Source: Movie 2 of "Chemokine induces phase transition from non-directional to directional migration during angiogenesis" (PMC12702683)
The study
The authors film living, anaesthetised zebrafish larvae while the hindbrain capillary network forms, and test what the chemokine receptor Cxcr4a and its ligands do in the migration of tip cells, the leading endothelial cells of new sprouts. Sprouts arise from the primordial hindbrain channel (PHBC); their possible targets are existing central arteries (CtAs).

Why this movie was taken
It shows a tip cell sprouting from the PHBC in a homozygous cxcr4a mutant, filmed from 3 days post fertilization; wild-type siblings were filmed for comparison but are not in this movie. Single panel, Tg(kdrl:EGFP): endothelial cells are green. Confocal time-lapse of the hindbrain, dorsal view, anterior to the top. The vessels are not labelled in the frames. The printed clock (apparently h:min:s) runs from 7:00:06 to 29:13:24; the frame interval is not stated. Scale bar 10 µm.

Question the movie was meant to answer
Without Cxcr4a, how do the tip cell and its protrusions behave over time, where does the cell move, and does it connect to another vessel?

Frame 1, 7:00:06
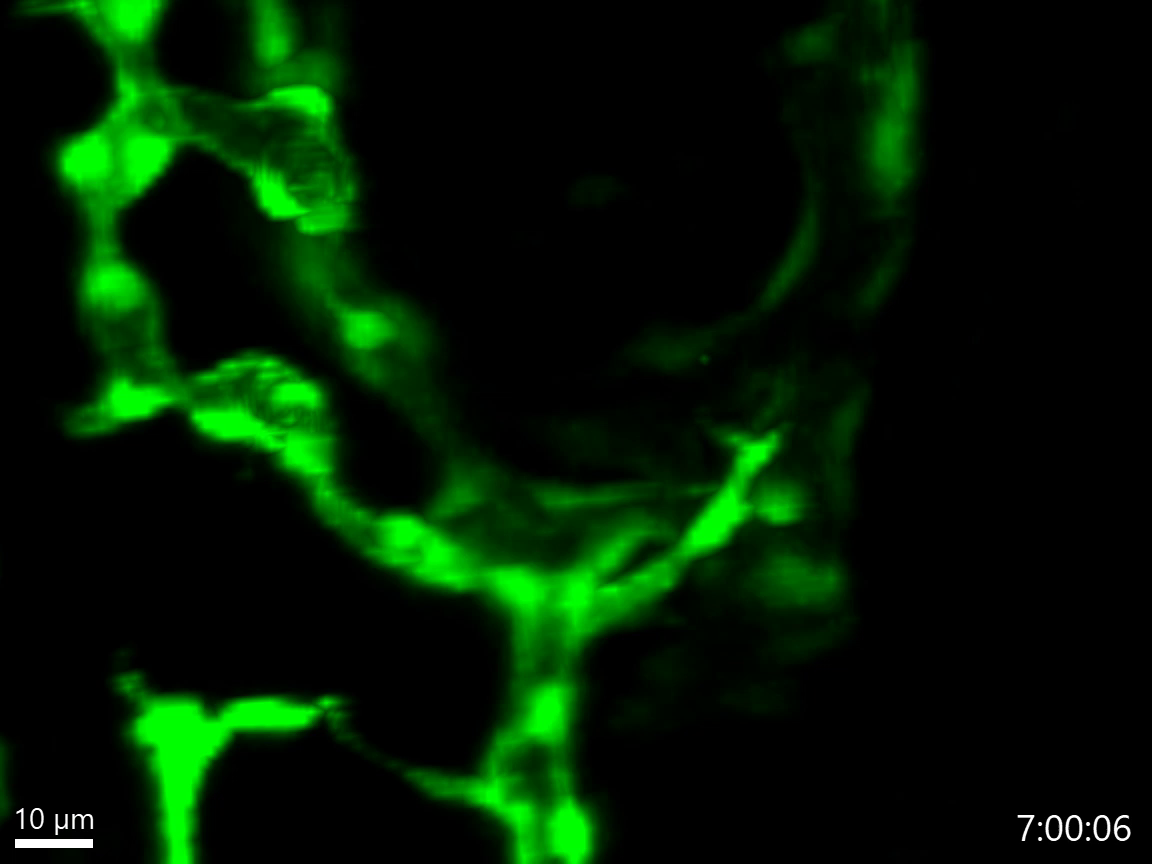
The hindbrain capillary network is still under construction here: perfused-looking vessels sit beside endothelial cells that are still extending blind processes. In normal sprouting, VEGF selects tip cells that leave a parent vessel such as the PHBC. They probe the tissue with actin-driven filopodia while stalk cells follow, then adhere to a target vessel, and a lumen opens to carry flow. Other zebrafish work found Cxcr4a enriched in unperfused hindbrain sprouts and needed for proper CtA connections. The mutant therefore tests whether this receptor is needed to move, to steer or to connect. EGFP fills the endothelial cells and shows their shape, but not chemokine signalling.

Several vessels already form a branched network, with dim cores between brighter walls that suggest open lumens. Near the posterior edge, a strongly fluorescent T-shaped endothelial structure sends a stout arm about 15 µm toward a neighbouring vessel. The arm ends in fine protrusions, the shape expected of a tip cell, so this is my leading candidate. A thin process from the neighbour nearly or actually meets it. Without Cxcr4a, endothelial cells can evidently still form protrusions. One frame cannot show whether that thread is a new contact, a retracting remnant or an overlap in depth. Another tapered, forked process extends from the branched vessel on the opposite side.

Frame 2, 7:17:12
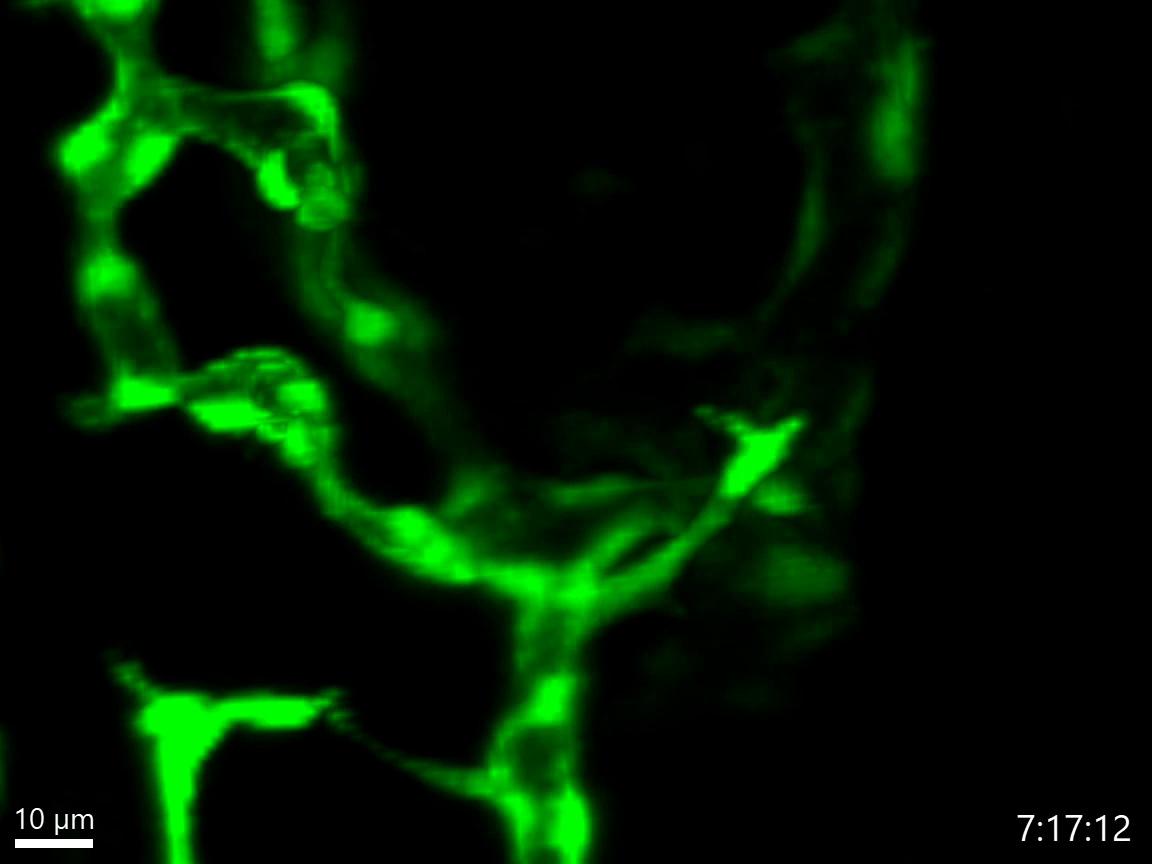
The forked endothelial process has a motile cell at its end, and over 17 minutes of clock time the cell pulls its body forward behind an already extended front. Many images repeat under advancing clock times, so the true interval may be nearer half an hour and the speed correspondingly lower. The thick, strongly fluorescent part, probably the nucleus-containing cell body, shifts roughly 8 µm away from the branch point. The front gains only about 3-4 µm, so the cell becomes shorter and broader, leaving a thinner stalk still joined to the vessel. This fits front adhesion followed by actomyosin contraction at the rear. The front splits into two diverging protrusions, one longer than before, as if the cell is probing more than one direction. Basic motility therefore survives without Cxcr4a; whether steering does is still open.

This cell now rivals the T-shaped structure as the tip cell to follow. The T-shaped structure's arm has barely moved and its thin thread persists, which argues against a rapidly retracting remnant but does not prove a contact. Only its opposite protrusion lengthens, by a few micrometres.

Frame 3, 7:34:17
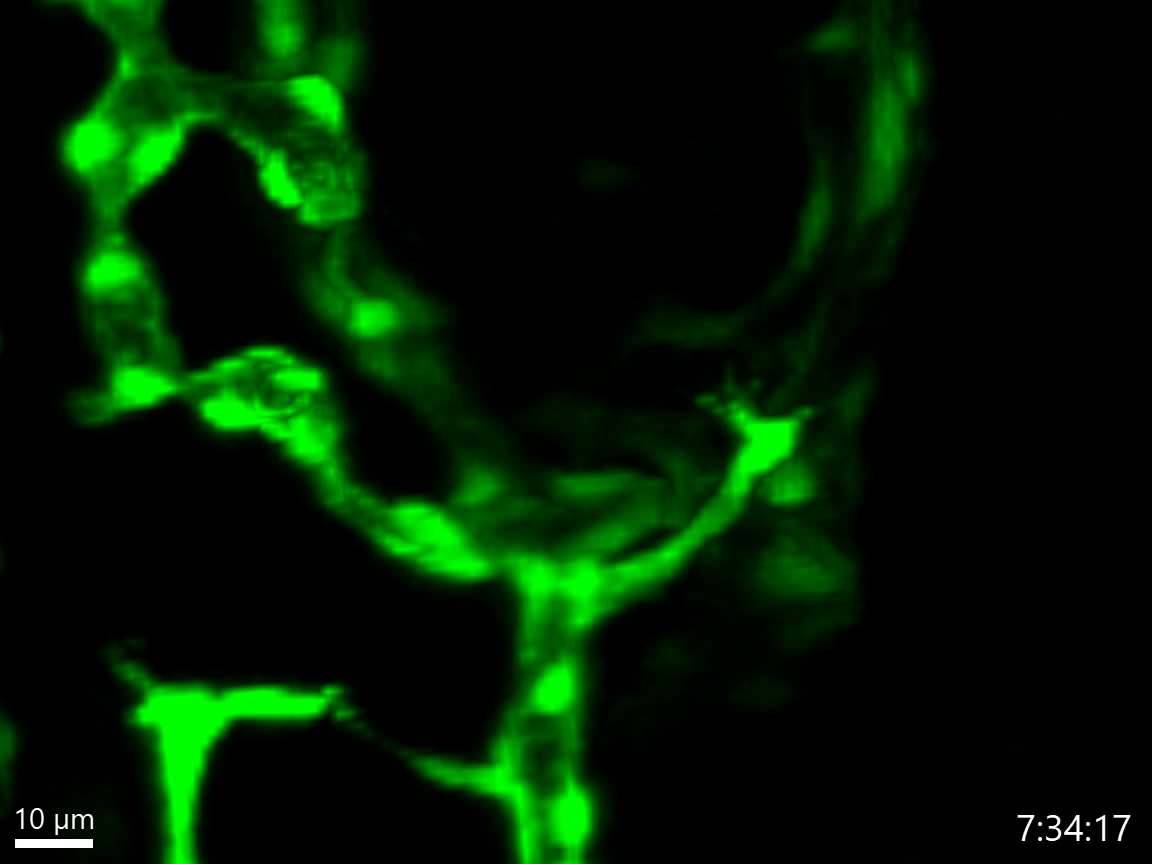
The migrating tip cell switches from hauling itself forward to probing. Its body advances only about 2 µm, against roughly 8 µm in the previous interval, while the front facing the vessel network breaks into several short, fine filopodia and the opposite protrusion stays out. I call the network side the midline side because central arteries normally grow from the PHBC dorsally and medially (PMC4456509), but the midline itself is not marked here. The change suggests a pull-and-pause cycle, in which actin-driven filopodia sample the tissue before the next contraction. Behind the body, the stalk now looks like one smooth, curved cord joined to the vessel, so the cell remains tethered to its parent. Without Cxcr4a, filopodia still form, but the cell has not yet committed to one direction.

At the T-shaped structure, the arm tip holds still, while the process from the neighbouring vessel becomes thicker and brighter along its base, with the faint thread still spanning the gap. Cytoplasm is probably moving into that process, as expected if a contact is being reinforced from the neighbour's side, although a change in focal depth could contribute. No continuous thick bridge or lumen has formed.

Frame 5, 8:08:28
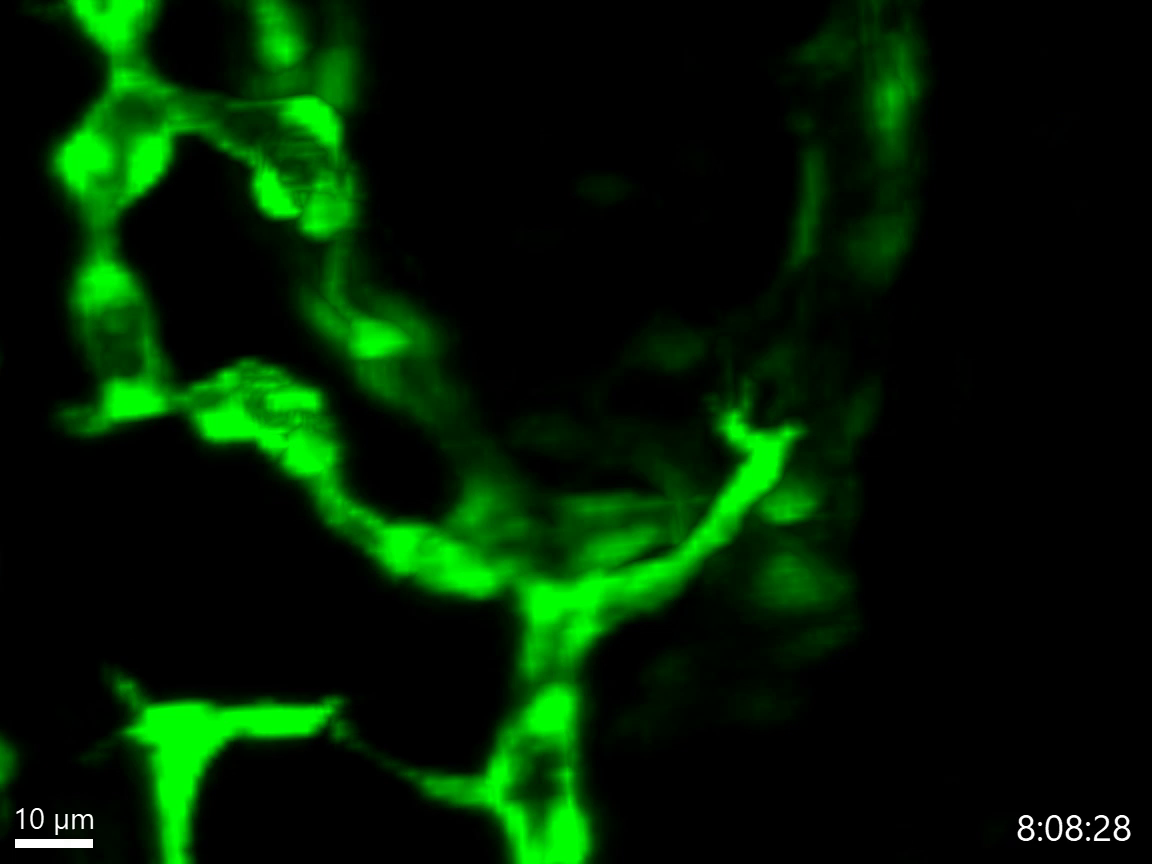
The tip cell holds its ground and remodels its front instead of migrating. Over 34 minutes its body makes no net advance; its slight backward shift matches a drift of about 2 µm in all the vessels. On the midline side, the spray of fine filopodia now rises from a thicker, brighter stub, so cytoplasm has probably flowed into one of the probing extensions and made it a sturdier arm. The opposite protrusion also persists, leaving a two-pronged front. The rounded cell body becomes longer and narrower, with more fluorescence in the adjoining stalk, as if rear contraction has relaxed while the front stays anchored. This fits the pause phase of the pull-and-pause cycle: the mutant cell can stabilize a protrusion but has not chosen between two directions.

At the T-shaped structure, the thin thread still spans the gap, but the neighbour's process has not thickened further, which weakens my suggestion of progressive reinforcement.

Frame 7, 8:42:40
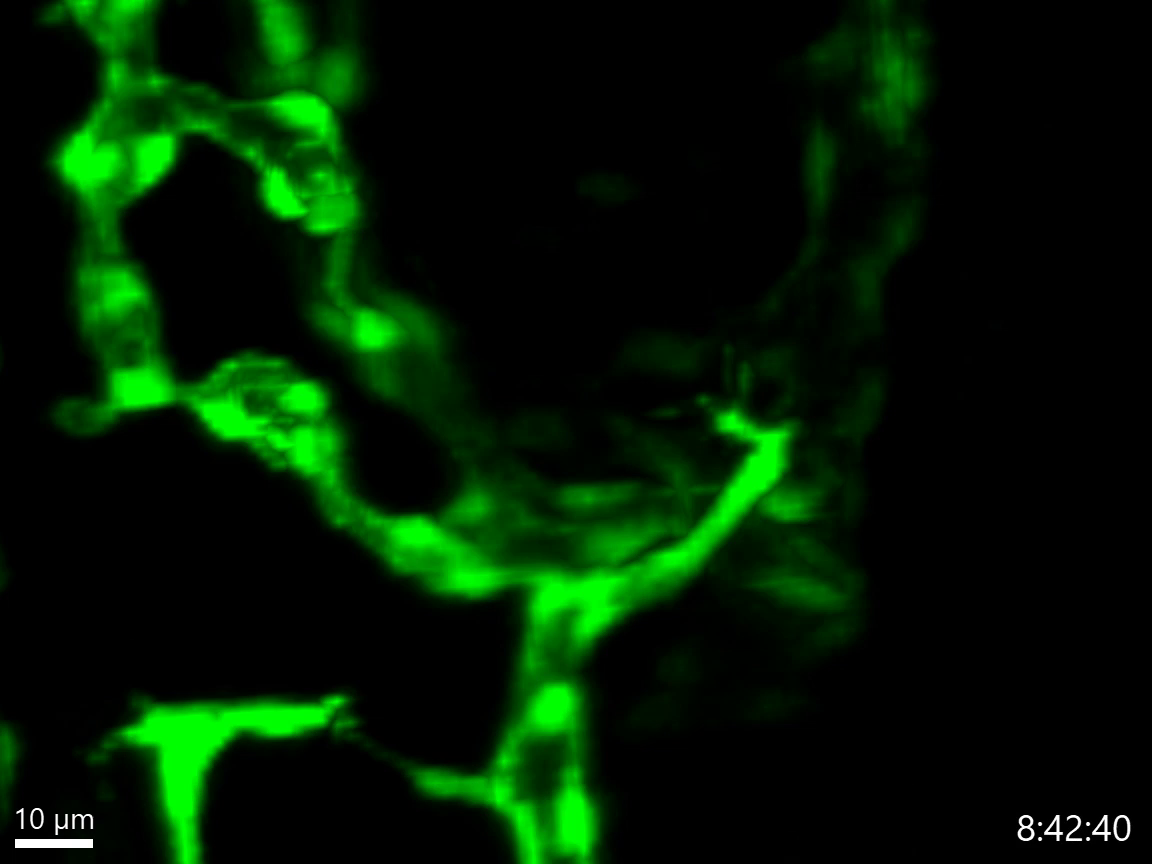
The tip cell begins to favour one side while its body stays put. The midline-side arm now leans further over and carries fine filopodia, one reaching about 5 µm toward the midline and others pointing anteriorly. The opposite prong shrinks to a blunt corner, losing perhaps 1-2 µm. This is an early bias, not yet a choice: probably actin assembly and adhesion now favour one front at the other's expense, though a change in focal depth could shorten a prong this small. The cell body makes no clear advance beyond tissue drift, so the pause has lasted over an hour while filopodia keep turning over. Losing Cxcr4a has not stopped this probing.

The T-shaped endothelial structure exchanges one probe for another. It withdraws most of its anterior protrusion while a new process, faint at 8:08, strengthens from the adjacent corner and points away from the neighbour and slightly posteriorly. So this endothelium also turns over its protrusions without Cxcr4a. Its thread toward the neighbour persists but stays faint and unthickened, so no lumen-bearing connection is evident.

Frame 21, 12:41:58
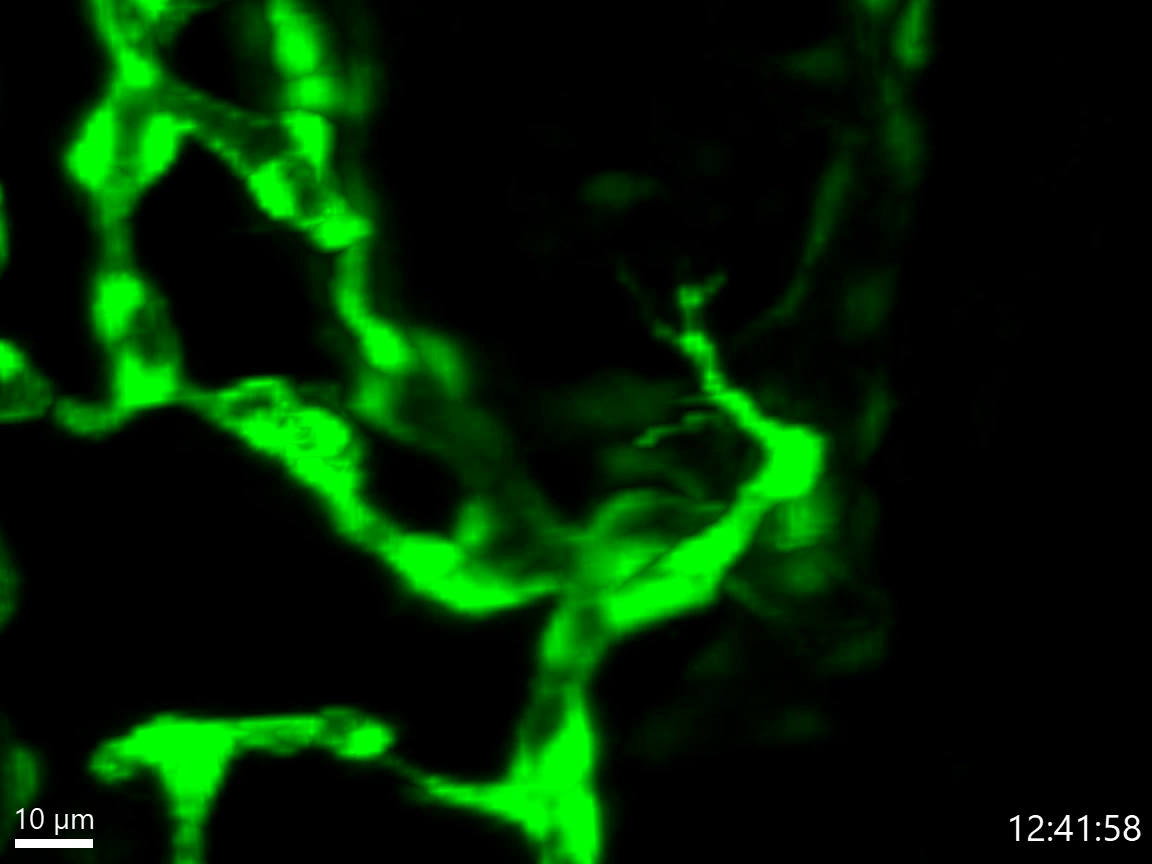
The tip cell resolves its two-pronged front: the midline-side prong has become one long arm, while the opposite prong has rounded into the thick cell body. This strengthens the early bias. The arm grows from roughly 10 to 25 µm including its fine tips, most of it by 11:16, and its forked tip then keeps remodelling. A side filopodium also persists, curving and partly shortening. The arm crosses vessel-free tissue without visible contact, and the tip's own body stays put beyond drift. So without Cxcr4a the cell can polarize and extend, but its protrusion has outrun its body. Behind it, a bright spindle-shaped mass, probably a follower's cell body, travels out along the stalk, from about 18 µm from the parent vessel at 10:08 to about 30 µm now, while a second mass gathers nearer the base. The sprout is therefore being supplied with cells or cytoplasm even while its tip body pauses.

The T-shaped structure's arm advances about 4 µm and swells at its end, with a dim core behind that could be an early lumen. The neighbour's process broadens and the gap narrows, reviving the idea of contact reinforcement; the bridge is still thin, with no continuous lumen visible.

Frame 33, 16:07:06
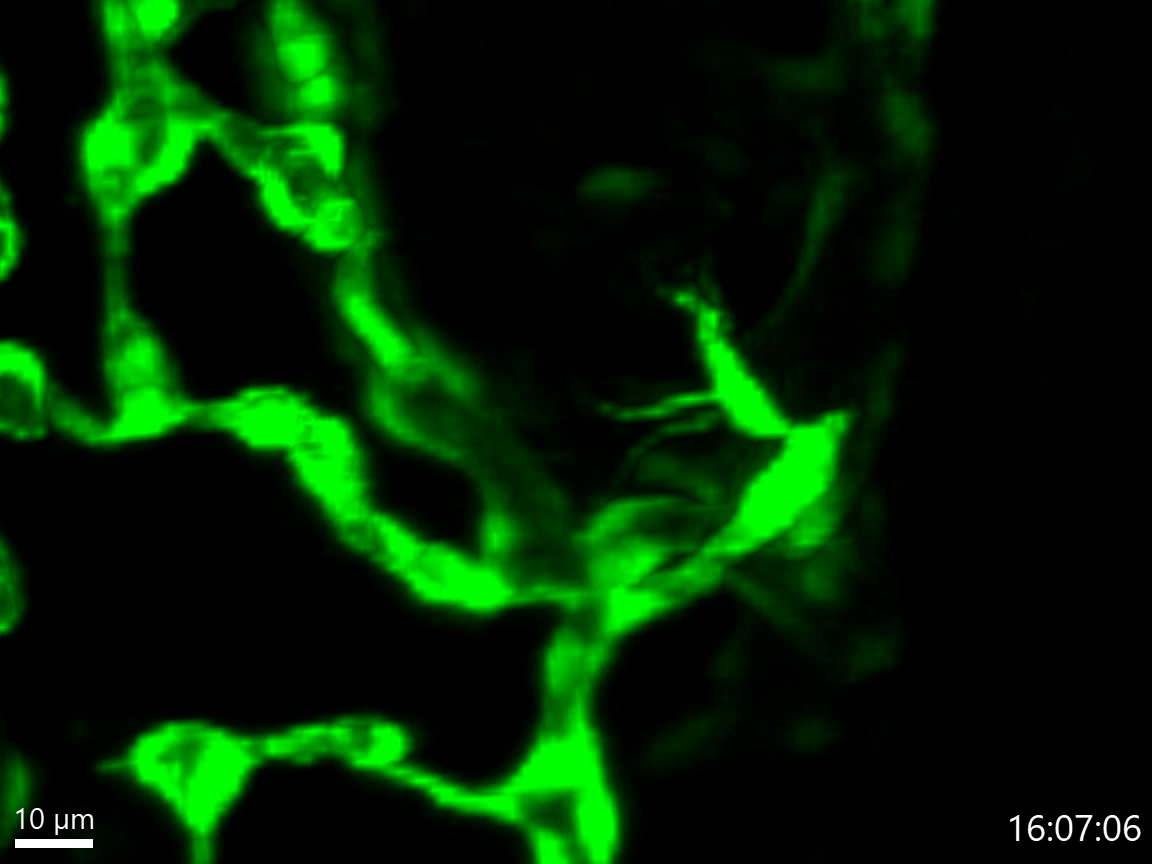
The tip cell stops gaining ground while the sprout behind it fills in. Its midline-side arm thins, then thickens from about 15:15 into a stout spindle, without net lengthening, while two long side filopodia keep probing toward the midline. The bright mass in the stalk travels more than 10 µm further and packs against the tip body by about 15:32, leaving a narrowed stalk and a second mass at the base. Such a compact, steadily moving mass is probably a follower's cell body, although only a nuclear marker could show it. A narrow waist separates arm from mass, so they could be two cells. A lateral point regrows from about 15:32, so my claim that the two-pronged front had resolved was premature. Without Cxcr4a, the sprout still moves, but its direction stays unsettled and no target contact is visible.

The T-shaped structure's thread becomes a continuous bridge to its neighbour, at least about 2 µm wide along its whole length by 14:07 and thicker since, supporting contact reinforcement. A dim core opens in the T's node, perhaps a lumen, but none clearly crosses the bridge. In the established network, one segment thins as its bright bulge shifts posteriorly, possibly early pruning.

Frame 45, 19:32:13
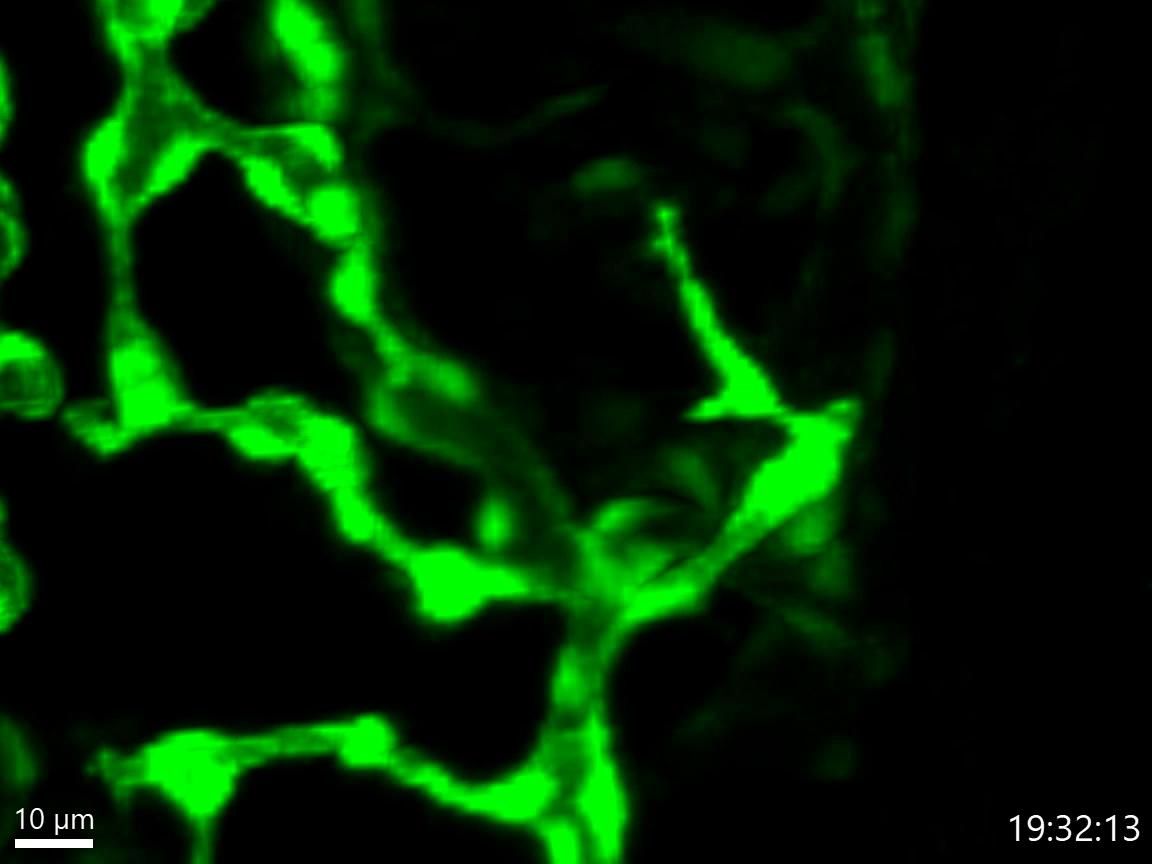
The mutant tip cell first builds up one protrusion, then reverses and invests in the other. Until about 18:24 its side filopodia consolidate into a stout arm, roughly 18 µm long, that curls back toward its own parent vessel, while the anterior arm shrinks to about 14 µm. The anterior arm then regrows to nearly 30 µm in about an hour, mostly by 19:15, and the side arm shrinks to a stub. This seesaw suggests that the two fronts compete for cytoplasm and actin machinery. Without Cxcr4a, the cell can extend fast but does not hold a direction. Its tip nears a dim, probably out-of-plane structure without clear contact. The main mass barely advances, and the narrow waist and lateral point persist.

Farther anterior, the network sends a second, much dimmer process, clear from about 18:06, into the same vessel-free area. It lengthens from roughly 18 to 29 µm by 19:32, so outgrowth is not confined to the followed cell; its dimness suggests another depth.

The T-shaped structure's bridge has broadened along its thinnest stretch, supporting a maintained connection, but its node has filled in, so the dim core I called a possible lumen is not a stable one. In the established network, an endothelial bulge moves anteriorly, leaving a thinner strand behind.

